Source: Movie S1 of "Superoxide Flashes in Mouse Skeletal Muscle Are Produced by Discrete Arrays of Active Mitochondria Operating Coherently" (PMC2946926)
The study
The author puts a fluorescent sensor into the mitochondria of adult mouse foot muscle (flexor digitorum brevis) by in vivo electroporation, isolates single fibers 4 to 5 days later, and images them live by confocal microscopy to study superoxide in the mitochondrial matrix.

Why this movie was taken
It is part of the basic description of the sensor signal in a fiber, with no drug or stimulus mentioned; fig. 2A comes from it. The single grey channel is ratiometric-pericam-mt (RPmt), targeted to the mitochondrial matrix, excited at 488 nm. RPmt was designed as a calcium sensor, but its cpYFP part also responds to superoxide, and the paper uses it as a superoxide sensor. It labels mitochondria between the myofibrils and under the sarcolemma. Single confocal plane, one frame per second for 3 min (180 frames), room temperature, median-filtered (radius 2). No clock or scale bar is visible; the methods give 0.08 µm per pixel, so the field is about 41 µm wide.

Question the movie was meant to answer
Does RPmt fluorescence in the mitochondria of the fiber change over time, and if so where, how much and for how long?

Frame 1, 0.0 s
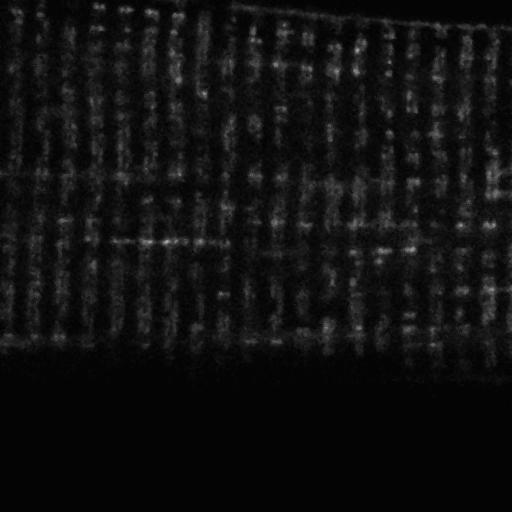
The fiber is at rest, and its mitochondria show only a dim, uneven RPmt signal, with none standing far above the others. Each mitochondrion oxidises fuel in its matrix and passes electrons down the respiratory chain, which pumps protons out across the inner membrane to drive ATP synthesis. A few electrons escape to oxygen and form superoxide, which matrix Mn-SOD normally removes.

The labelled mitochondria form transverse bands about 2.1 µm apart, one per sarcomere, so the fiber is near slack length. In mammalian fast fibers such mitochondria typically lie in pairs beside the Z-line, close to the calcium-release sites, and some bands here look partly double. Other mitochondria run lengthwise between myofibrils; one bright row crosses about five sarcomeres. The dark spaces are mostly contractile filaments, which lack sensor. A thin labelled line follows one edge of the fiber, probably the layer under the sarcolemma.

The experiment asks whether superoxide in the matrix changes spontaneously, and whether single mitochondria or connected groups change together. Brighter spots now may simply hold more sensor or lie better in focus, so only a change over time will be informative. Calcium and matrix pH can also affect RPmt, so brightness alone cannot identify superoxide.

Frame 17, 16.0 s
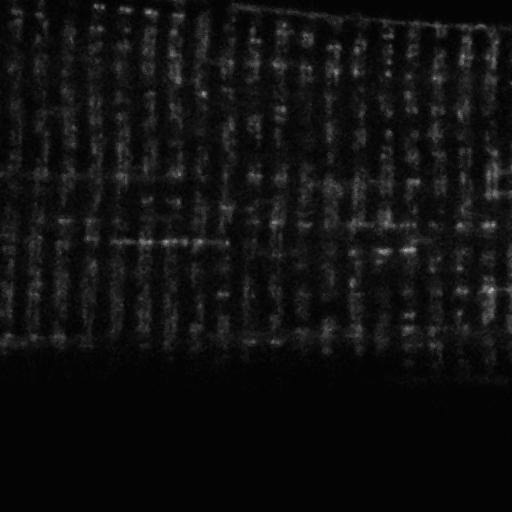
A few mitochondria already fire on their own while most of the fiber holds a steady matrix signal. In a short lengthwise row, one mitochondrion under 1 µm across brightens in steps from about 5 s, reaches about 1.7 times its starting RPmt signal at 7 s and then decays over 10 to 15 s. Its neighbour in the same row starts later, at about 12 s, and is still rising at 16 s, so the two do not share one responding matrix. In a band beside another lengthwise row, a patch roughly 1 µm long steps up about 1.5-fold at 3 s and eases slowly. A fast rise, slow decline and quiet surroundings would fit a local excess of superoxide production over its removal, or an alkaline shift.

At 12 s, two adjacent bands just under the sarcolemma, and the thin arch that joins them there, brighten within the same second by about 30 to 40%. They behave as one coupled unit spanning a sarcomere, so coupling is not confined to single bands.

The brightest lengthwise row holds steady, so its brightness more likely reflects sensor content or focus. The bands keep their positions and spacing, so the fiber is not contracting.

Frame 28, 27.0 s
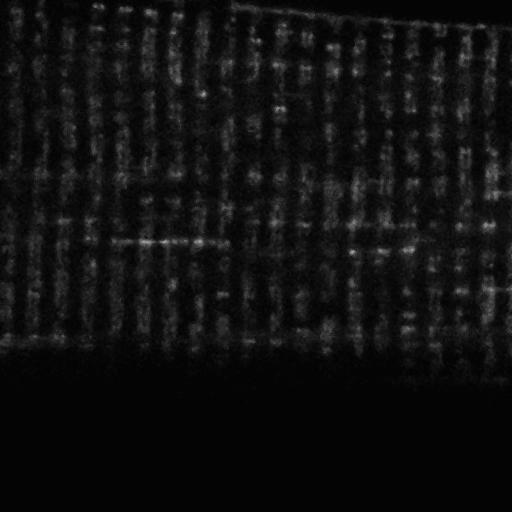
A single group of mitochondria produces a clear flash while the earlier events fade. In one transverse band, about 3 µm from the brightest lengthwise row, a spot just under 1 µm across is at baseline at 19 s, about 2.5 times brighter by 21 s and still more than halfway up at 27 s. The adjacent bands do not follow and the bands keep their spacing, so this is a local matrix change, through superoxide or an alkaline shift, and neither contraction nor a general focus change.

In the short lengthwise row, the mitochondrion that peaked at 7 s is back near its lowest level by about 24 to 27 s, and the neighbour that started at 12 s peaks near 18 s and is fading. A third one at the end of that row rises slightly from 22 s. Its rise while the others dim therefore reflects separate events at different stages, which argues for separate matrices in this row.

The patch beside the other lengthwise row is back at its starting level, and the two bands joined under the sarcolemma are relaxing, so both were transients. A group deeper in the fiber begins to brighten at about 25 s. Superoxide, pH and calcium remain possible causes.

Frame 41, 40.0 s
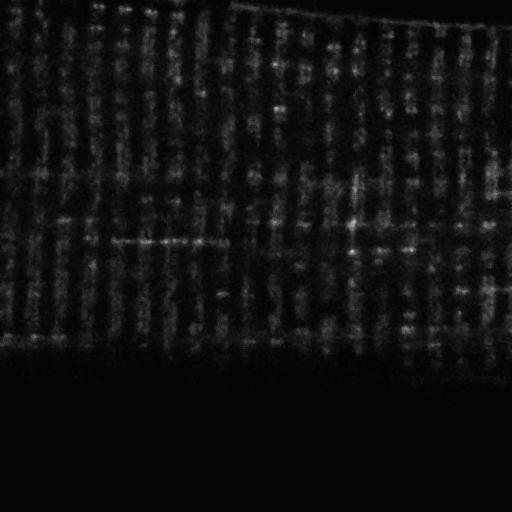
One transverse group of mitochondria begins a larger matrix event. Within a single band, the mitochondria along a thin streak about 6 µm long, including the crossing with a lengthwise row, brighten from about 36 to 38 s and clearly by 40 s; the crossing had already taken a smaller step up at 20 to 24 s. The rest of that row and the neighbouring bands show no matching rise, and the bands stay in place, so a general focus change or contraction is unlikely.

This pattern suggests that mitochondria lined up across the fiber are coupled, while those along the row are at least partly separate. Glycolytic muscle in other work has mitochondrial networks oriented mainly across the fiber, with stronger electrical coupling in that direction [PMC6269443]. Superoxide production may be outpacing Mn-SOD, but a matrix pH or calcium change could also raise the signal.

The mitochondria that flashed at 20 to 21 s are close to baseline by about 34 s, so that event lasted a little over 10 s. By contrast, the group that began to brighten at 25 s climbs gradually and has about doubled by 35 s. Some matrices therefore change abruptly and others over several seconds.

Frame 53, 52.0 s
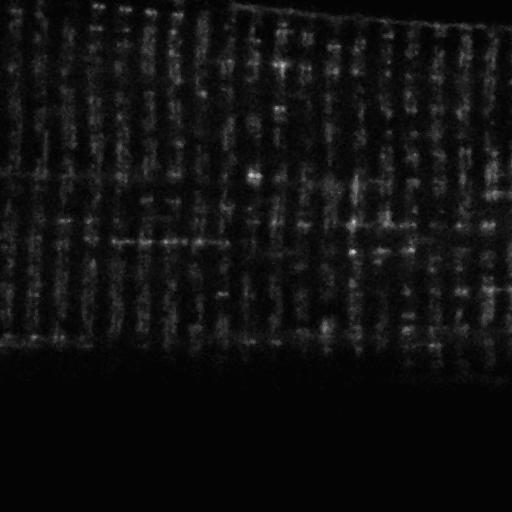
A small group of mitochondria produces a flash about three times its resting RPmt signal, the largest so far. In one transverse band, a spot about 1.2 µm across is dim at 40 s, rises through 41 and 42 s, peaks at 44 s and has lost about 40% of its rise by 52 s. The fast rise would fit a burst of matrix superoxide, with the slower decline reflecting falling production or slow sensor recovery. In other cells such flashes coincide with brief matrix depolarisation, and a superoxide-insensitive probe reports them as alkaline transients [PMC3981180], so pH remains a strong rival.

The spot has two lobes that brighten together, perhaps paired mitochondria flanking a Z-line, while adjacent bands stay quiet. With no contraction, a fiber-wide calcium release is unlikely.

The streak seen at 40 s peaks at 42 s, drops within about 3 s and then holds well above its earlier level, so its matrix has not fully recovered. A spot near the opposite fiber edge doubles by 43 s and declines slowly. At 50 to 51 s a T-shaped group near the sarcolemma nearly doubles, a small spot elsewhere jumps, and the band patch that fired at 3 s fires again. These sites are many micrometres apart, so they probably fire independently.

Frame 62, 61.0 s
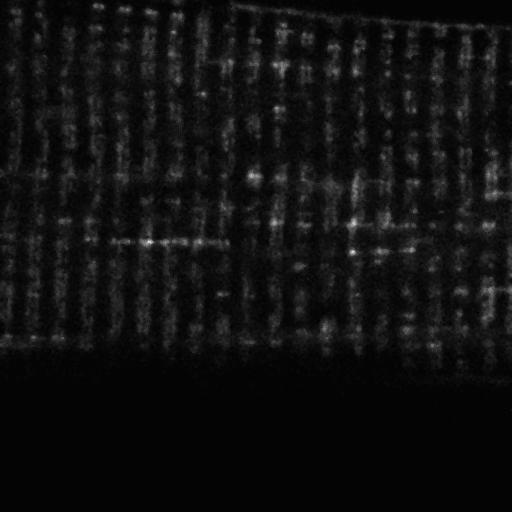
Separate mitochondrial groups are at different stages of their own flashes, so the matrix changes remain local and unsynchronised. The two-lobed group has dimmed slightly since 52 s but is still nearly twice its resting level at 61 s, about 20 s after it fired. A smaller group between it and the T-shaped one spikes at 49 s and again at 53 to 54 s, on top of a rise that began at 25 s, and is falling by 61 s but not yet at baseline. The T-shaped group stays raised. Decay therefore differs between groups, perhaps because superoxide production stops sooner in some; slow recovery of matrix pH could look the same.

In the band next to the two-lobed group, mitochondria along about 4 µm brighten by roughly 40% from about 56 s. The delay of roughly 14 s argues against one shared matrix, though a slow influence between neighbours cannot be excluded.

The brightest lengthwise row is now active too. Two of its mitochondria step up at 56 to 57 s, and at 61 s another, at a band crossing, becomes about 1.7 times brighter within a second as a little of the band lights with it. These separate onsets suggest that the row is a chain of distinct units. The bands stay in place, so the fiber remains relaxed.

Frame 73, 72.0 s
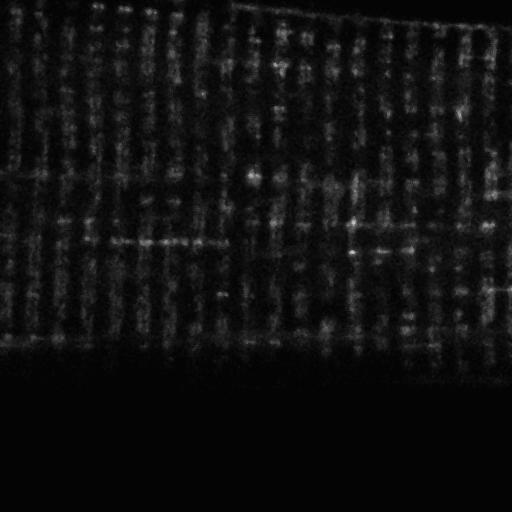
A new mitochondrial group fires independently of the earlier ones. In a transverse band about 7 µm inside the sarcolemma, a wedge-shaped spot about 1.3 µm long goes from baseline at 63 s to about 1.7 times that level at 64 to 65 s, and is still well raised at 72 s. This would fit a sudden start of matrix superoxide production that is then partly sustained, or an abrupt alkaline shift that recovers gradually. Neighbouring bands stay quiet and in place, so contraction or a general focus shift is an unlikely cause.

The two bands joined by an arch under the sarcolemma fire together a second time at 66 s, 54 s after the first, again within one second and with the arch included. Repeating as a unit is good evidence that these mitochondria are coupled, along the fiber as well as across it.

The two-lobed group changes little and remains raised about 30 s after firing; its matrix has not recovered. The modest rise in the band beside it peaks near 63 s and has eased.

The row mitochondrion that brightened at 61 s decays smoothly, with about a quarter of its rise left at 72 s, so it was a true flash about 0.7 µm across.

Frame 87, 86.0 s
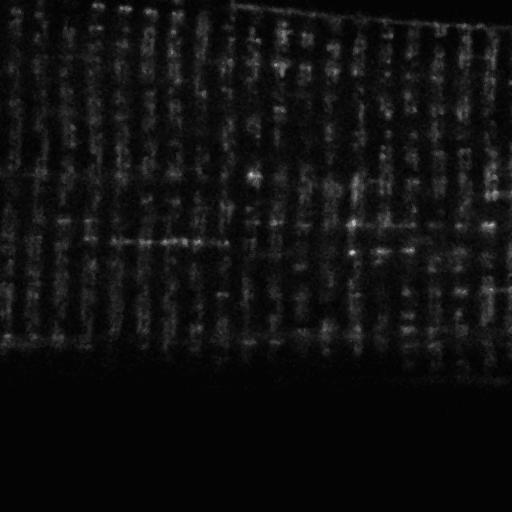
Recovery and new firing go on side by side. The wedge-shaped group inside the sarcolemma declines slowly and then drops to the level of its band within about a second at 78 s, roughly 14 s after its rise. So sharp an end suggests that its matrix disturbance stops abruptly rather than merely running down. The slight rise in the band beside the two-lobed group fades too.

In the brightest lengthwise row, one mitochondrion jumps by about half at 79 s and holds through 86 s, although the rest of the row stays steady. It is a different unit from the one that flashed at 61 s and had itself brightened at 57 s, so single mitochondria in the row can fire more than once. About 2 µm beneath the sarcolemma, another spot climbs slowly to about 1.5 times its resting level, peaking near 74 and 83 s.

The two-lobed group is still clearly raised at 86 s, about 44 s after firing, and the T-shaped group also stays bright. Superoxide is normally removed very quickly near Mn-SOD, so a signal lasting this long would need continued production, slow sensor recovery or a lasting pH shift. Recovery therefore seems to be set within each group. The bands keep their places, so the fiber remains relaxed.

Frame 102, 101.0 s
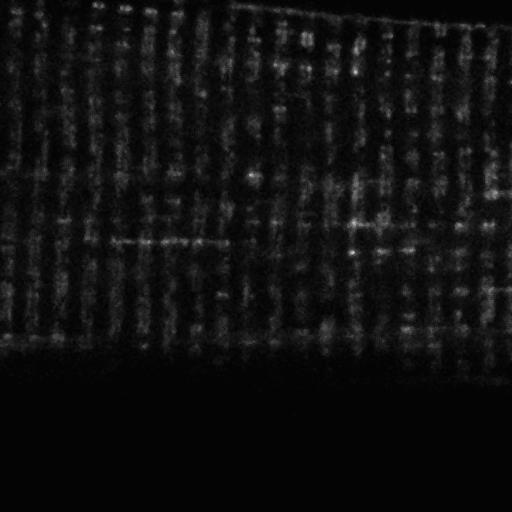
Two new mitochondrial groups fire near the sarcolemma, about a second and two sarcomeres apart. The first, about 2.5 µm inside the fiber edge, steps up at 88 to 89 s, again to about twice its resting level at 96 s, and is still raised at 101 s. Its two lobes lie side by side across the band, which fits paired mitochondria flanking a Z-line and responding together. At 97 s a second group lights up along about 3 µm of its own band, with bright spots at both ends rising in the same second, suggesting coupled mitochondria across the fiber. The band between the two groups shows no matching rise, so a spreading wave is unlikely and the close timing may be chance.

From about 98 s a lengthwise link between two bands brightens along with parts of both, forming an H-shaped group that is still rising at 101 s. Coupling can thus also run along the fiber.

The two-lobed group that fired at 42 s loses about a third of its remaining rise within a second at 95 s and then holds level, still raised after nearly 60 s. A step like this suggests that one part of the group recovered abruptly while the rest did not. The bands hold their spacing, so the fiber remains relaxed.

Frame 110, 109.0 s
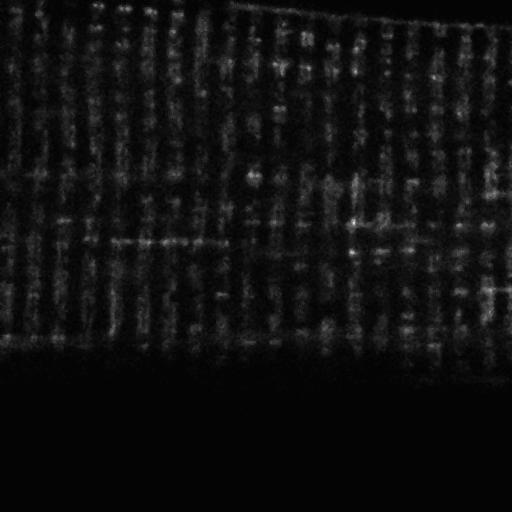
Most mitochondria stay near baseline, and no compact flash like the one at 42 s fires, but a new streak lights at the end of the interval. Near the fiber edge opposite the recent pair, mitochondria along about 4 µm of one transverse band are slightly raised at 107 to 108 s and step up together at 109 s to about 1.6 times their resting level. The whole streak rises in the same second while neighbouring bands stay quiet, which suggests tightly coupled mitochondria. Linear flashes along a Z-line are known in mouse muscle in vivo and are read as connected neighbours [PMC4589561]. Elsewhere, a stretch of band joined to a lengthwise row rises modestly from about 105 s and remains raised, another candidate.

The lengthwise link of the H-shaped group peaks near 102 s and has largely faded by 109 s, while the spot where it meets a band stays bright, so it was a small transient. Of the two recent groups near the sarcolemma, the longer one dims more than the paired one. The two-lobed group is still raised 67 s after firing, so whatever superoxide or pH change sustains its signal has not ended. The bands hold position, so the fiber remains relaxed.

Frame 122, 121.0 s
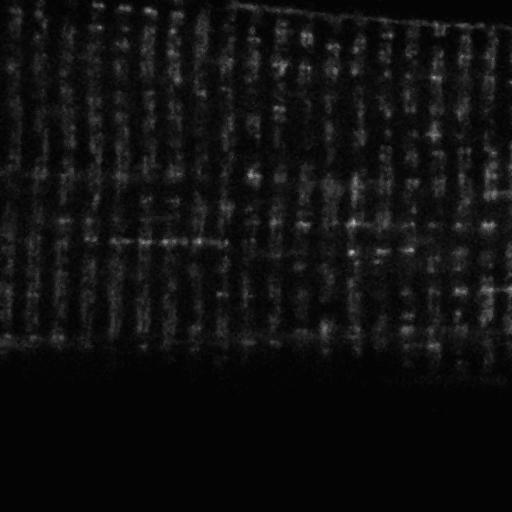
A new small group of mitochondria begins to fire while most of the network stays near baseline. In one transverse band about 9 µm inside the sarcolemma, a patch about 1.1 µm across is ordinary at 117 s, jumps by about 40% at 118 s and is brighter still at 121 s. Adjacent bands do not follow, so a local change in matrix superoxide or pH is more likely than a fiber-wide calcium release. Its decay has yet to be seen.

The 4 µm streak that lit at 109 s fades slowly and together along its length: about half of its rise is gone by 117 to 118 s, and roughly a third remains at 121 s. Its mitochondria therefore share their recovery as well as their onset, which strengthens the case for coupling. The two-lobed group, by contrast, is still raised 79 s after firing. Such different durations again suggest that each group ends its own event, perhaps when superoxide production stops or matrix pH recovers.

One spot on a lengthwise row rises modestly from about 115 s, too weakly to call a flash. The bands hold position, so the fiber remains relaxed.

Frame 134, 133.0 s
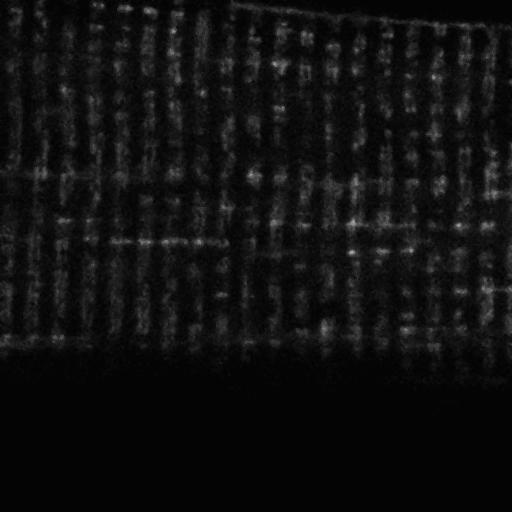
Three mitochondrial groups fire within about 4 s, two of them within a few micrometres of each other. The first, in the same transverse band as the patch from 118 s but about 4 µm deeper, is ordinary at 123 to 125 s, raised by 126 to 127 s, peaks at 128 s and stays raised at 133 s. Its signal forms a small ring or pair about 1.5 µm across, perhaps mitochondria curving around a myofibril or flanking a Z-line. The mitochondria between it and the patch show no clear rise, so there is no evidence of a spreading wave.

One sarcomere away, a single mitochondrion on a lengthwise row jumps about 1.7-fold at 129 s and, after a small initial drop, holds that level through 133 s. It behaves as a sustained event.

Far from both, a group reaching about 1.7 µm along the fiber and 1 µm across it, where a lengthwise row meets a band, steps up about 1.7-fold at 125 s and is decaying by 133 s. Its length along the fiber again shows coupling in that direction.

The patch from 118 s peaks near 121 to 126 s and has weakened by 133 s. The two-lobed group remains modestly raised 91 s after firing. The bands hold position, so the fiber remains relaxed; superoxide and pH still cannot be separated.

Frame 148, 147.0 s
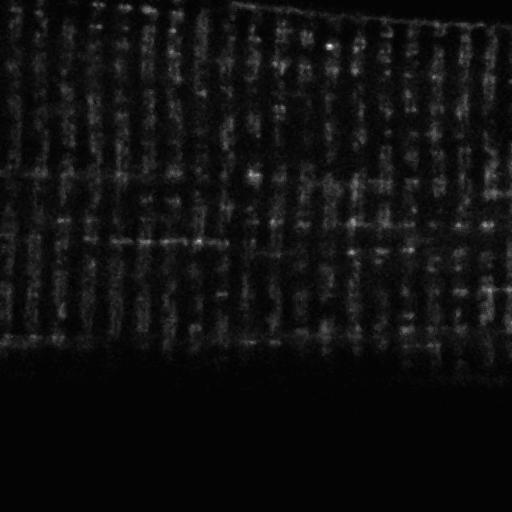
A new mitochondrial spot fires close to the sarcolemma, and two groups that had fired before brighten again. The new spot, less than 1 µm across and about 2 to 3 µm inside the fiber edge, begins to rise at 142 s and has about doubled by 147 s. It lies in the band between the two groups that fired at 96 to 98 s and had shown no matching rise then. Both ends of the later of those groups brighten again at 142 to 143 s, within about a second of the new spot. So close a start, one sarcomere away, makes local coupling plausible, though chance remains an alternative.

The two-lobed group surges at 145 s and eases by 147 s, about 100 s after its first flash. Its matrix may be unstable, with renewed superoxide production or a fresh alkaline shift, rather than simply returning to rest. The T-shaped group holds a steady plateau above its resting level.

Near the opposite fiber edge, a spot about 1 µm long doubles between 145 and 147 s. Earlier, one small spot flashed for only about 2 s at 139 to 140 s, so the shortest events end almost at once. The ring-like group that fired at 127 s has largely faded. The bands hold position, so the fiber remains relaxed.

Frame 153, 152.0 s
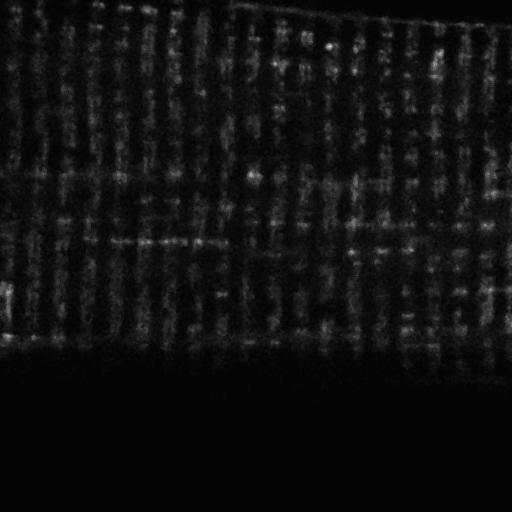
Two mitochondrial groups near opposite edges of the fiber brighten, nearly 40 µm apart and with different onsets. Beneath the sarcolemma, mitochondria along about 2 µm of one band climb gradually from about 148 to 149 s and are more than twice their resting level at 152 s. In the other group, a stretch of about 3 µm is ordinary at 151 s and about twice as bright at 152 s, together with a spot at the fiber edge in the same band. Such a joint rise within a second suggests coupled mitochondria, although the segment between stretch and spot rises less. The gradual onset of the first group may mean that its matrix change builds up slowly or recruits its mitochondria in turn. Neighbouring bands stay quiet, so the two onsets are probably independent, and neither group's decay has been seen.

The spot that began firing at 142 s is still raised but slightly weaker. The two-lobed group also stays raised, 110 s after its first flash and 7 s after its second surge, which fits a sustained matrix disturbance more than one brief superoxide burst. The bands hold position, so contraction is not driving these changes.

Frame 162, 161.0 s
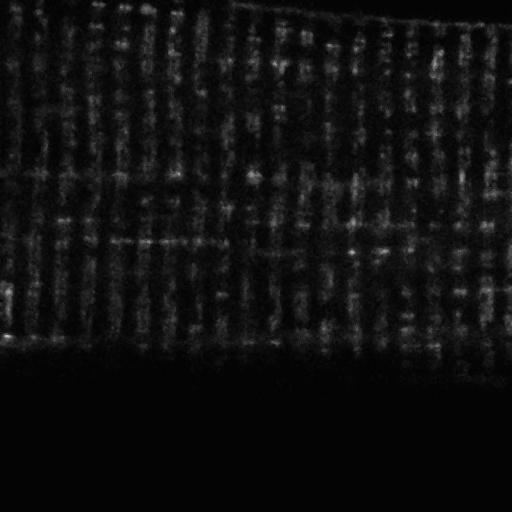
A new, very local flash begins while most of the network stays near baseline. About 12 µm inside the sarcolemma, mitochondria along roughly 1.3 µm of one band are ordinary through 155 s, rise in steps from 156 s and are about twice their resting level by 161 s. The rest of that band and its neighbours do not follow, so only one or a few coupled mitochondria seem to have changed, through superoxide production or an alkaline shift; the decay is still to come.

In the short lengthwise row, the mitochondrion that flashed at 7 s fires a second time at 157 to 158 s, less strongly. It had recovered from the first event, so a flash does not permanently disable it. Another spot near the sarcolemma nearly doubles at 159 s and is already fading.

Both groups that lit by 152 s remain raised 9 s later. The long stretch near the opposite edge has hardly declined, while the brightest part of the group beneath the sarcolemma has lost about 40% of its rise. The small spot that began firing at 142 s drops sharply by 154 s, and the one near the opposite edge also ends between 151 and 154 s, so such recoveries can be abrupt. The two-lobed group stays raised 119 s after first firing. The bands hold position, so the fiber remains relaxed.

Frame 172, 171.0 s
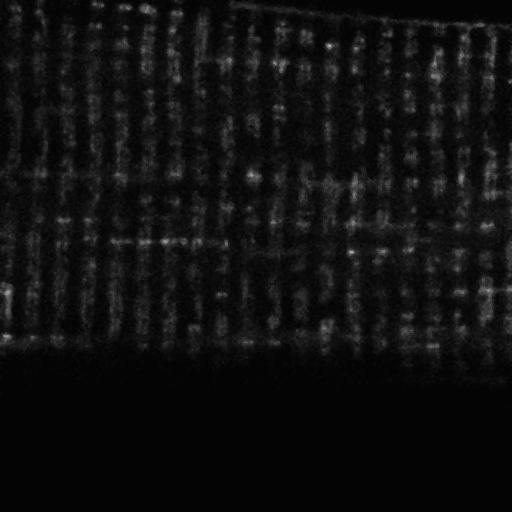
Small groups of mitochondria keep changing one by one, and several have fired before. The spot 2 to 3 µm beneath the sarcolemma that fired at 142 s and ended at 154 s brightens again at 171 s. The 4 µm streak of 109 s lights along its length a second time at about 165 s, and the two bands joined by an arch under the sarcolemma rise together a third time at 171 s, more weakly. Firing in the same outline each time points to fixed coupled units that recover and become active again.

Near the opposite fiber edge, a patch in one band is raised by 165 to 167 s and stays up. About 5 µm inside the sarcolemma, a faint lengthwise link spanning one sarcomere appears by 168 s, and the mitochondria where it meets a band brighten by about a quarter with it. At 171 s, one mitochondrion in the brightest lengthwise row steps up, too late to judge.

The 1.3 µm group that lit by 161 s falls within about 3 s to a plateau and is still well above rest at 171 s, so it has recovered only in part. The two groups from 152 s also remain raised, as does the two-lobed group 129 s after firing. The bands hold position, so the fiber remains relaxed; superoxide and pH remain inseparable.

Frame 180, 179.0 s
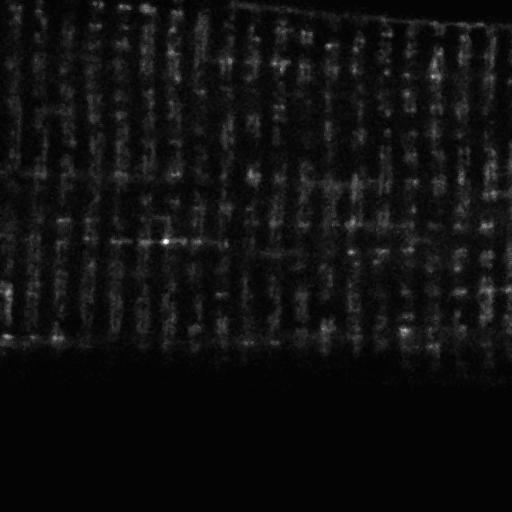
A mitochondrion in the brightest lengthwise row reaches a full flash just before recording ends. Where the row crosses a transverse band, a spot about 0.6 µm across that stepped up at 171 s stays raised, then climbs steeply from 177 s to about 2.4 times its resting level at 178 to 179 s. This two-stage onset may be a weak matrix change that tips into a larger one. One neighbour in the row rises modestly, but the rest stays steady, so the row's mitochondria do not all share one responding matrix. A thin branch along the crossing band also brightens, bending toward the next band by 179 s, perhaps one branched mitochondrion or close neighbours. The decay falls outside the movie.

Near the opposite fiber edge, another spot under 1 µm across doubles between 174 and 177 s and is already declining at 179 s, a flash of comparable kind. The spot beneath the sarcolemma that fired again at 171 s is partly recovered.

With the fiber relaxed throughout, the matrix signal changes spontaneously in separate micrometre-scale groups, some repeatedly, for seconds to over two minutes. Superoxide bursts could explain this, but RPmt alone cannot exclude pH or local calcium changes.

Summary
Mitochondria in this resting fiber oxidise fuel to make ATP, mostly in transverse bands about 2.1 µm apart, with some rows running lengthwise. Electrons escaping the respiratory chain form matrix superoxide, which Mn-SOD normally removes. The fiber-wide RPmt signal stayed nearly constant for 3 min (about 3% lower at the end), while small groups brightened on their own throughout. Flashes were present from the start: a patch at 3 s, a mitochondrion in a short row at 7 s, two bands joined under the sarcolemma at 12 s and a band spot at 20 to 21 s. A band streak rose by 40 s and a two-lobed group flashed to about three times its resting level at 42 to 44 s. Others followed near 50, 61, 64, 79, 96 to 98, 109, 118, 125 to 129, 142, 148 to 152, 156 to 161 and 171 to 178 s. In all there were roughly 65 abrupt local rises, several at repeat sites. Most rises took a few seconds or less. Some groups recovered in seconds, some ended in one abrupt step and some held a plateau; the two-lobed group was still raised at 179 s. Bands held their spacing, so contraction did not drive these changes. Superoxide bursts could explain them, but RPmt also responds to matrix pH and calcium.

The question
Yes: RPmt signal changes spontaneously in scattered groups, from under 1 µm to about 6 µm long, in bands, lengthwise rows and near the sarcolemma. The movie answers where clearly: comparing 7, 21, 52, 101, 147 and 179 s shows different groups raised each time. Peaks were mostly about 1.3 to 3 times the local resting signal after light smoothing, so the true range for single mitochondria may be wider. Duration ranged from about 2 s (139 s spot) through roughly 10 to 15 s (20 s and 64 s groups; the 109 s streak had lost about half its rise in 8 to 9 s) to more than 2 min (two-lobed group). The 178 s event outlasted the recording. The movie cannot show that superoxide is the cause; in other cells a superoxide-insensitive probe reports similar flashes as alkaline transients [PMC3981180].

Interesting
1. The same units fired more than once: the pair of bands joined under the sarcolemma at 12, 66 and 171 s, the 4 µm streak at 109 and 165 s, a sub-sarcolemmal spot at 142 and 171 s, and a short-row mitochondrion at 7 and 158 s. The two-lobed group surged at 145 s without having recovered, and it fell in a step at 95 s. These matrices seem to switch between states, perhaps through unstable membrane potential; the repetition is clear, the cause a guess. Imaging TMRM and a pH sensor together, with and without a superoxide scavenger, would test this.

2. Mitochondria along a band often rose together within a second (97, 109, 152 s), whereas units in the brightest lengthwise row fired separately (57, 61, 79, 178 s). Coupling may be greater across the fiber, as reported for glycolytic muscle [PMC6269443], although the joined bands and the H-shaped group show some coupling along it. In mouse foot-muscle fibers such networks are not extensive [PMC4178183]. Joint firing need not mean a shared matrix, since flashes can spread between touching mitochondria without exchange of matrix protein [PMC3981180]. Photoactivated matrix GFP and electron microscopy could map the connections.

3. Some groups fired near earlier ones (96, 97 and 142 s; 118 and 126 s in one band), which might suggest that one event primes its neighbours. Across the whole movie, however, rises at different sites within 5 µm and 10 s of each other were no more common than expected if their times were shuffled (17 pairs against 17), so strong priming is unlikely; a weak effect could be missed. Locally triggered flashes would test it better.

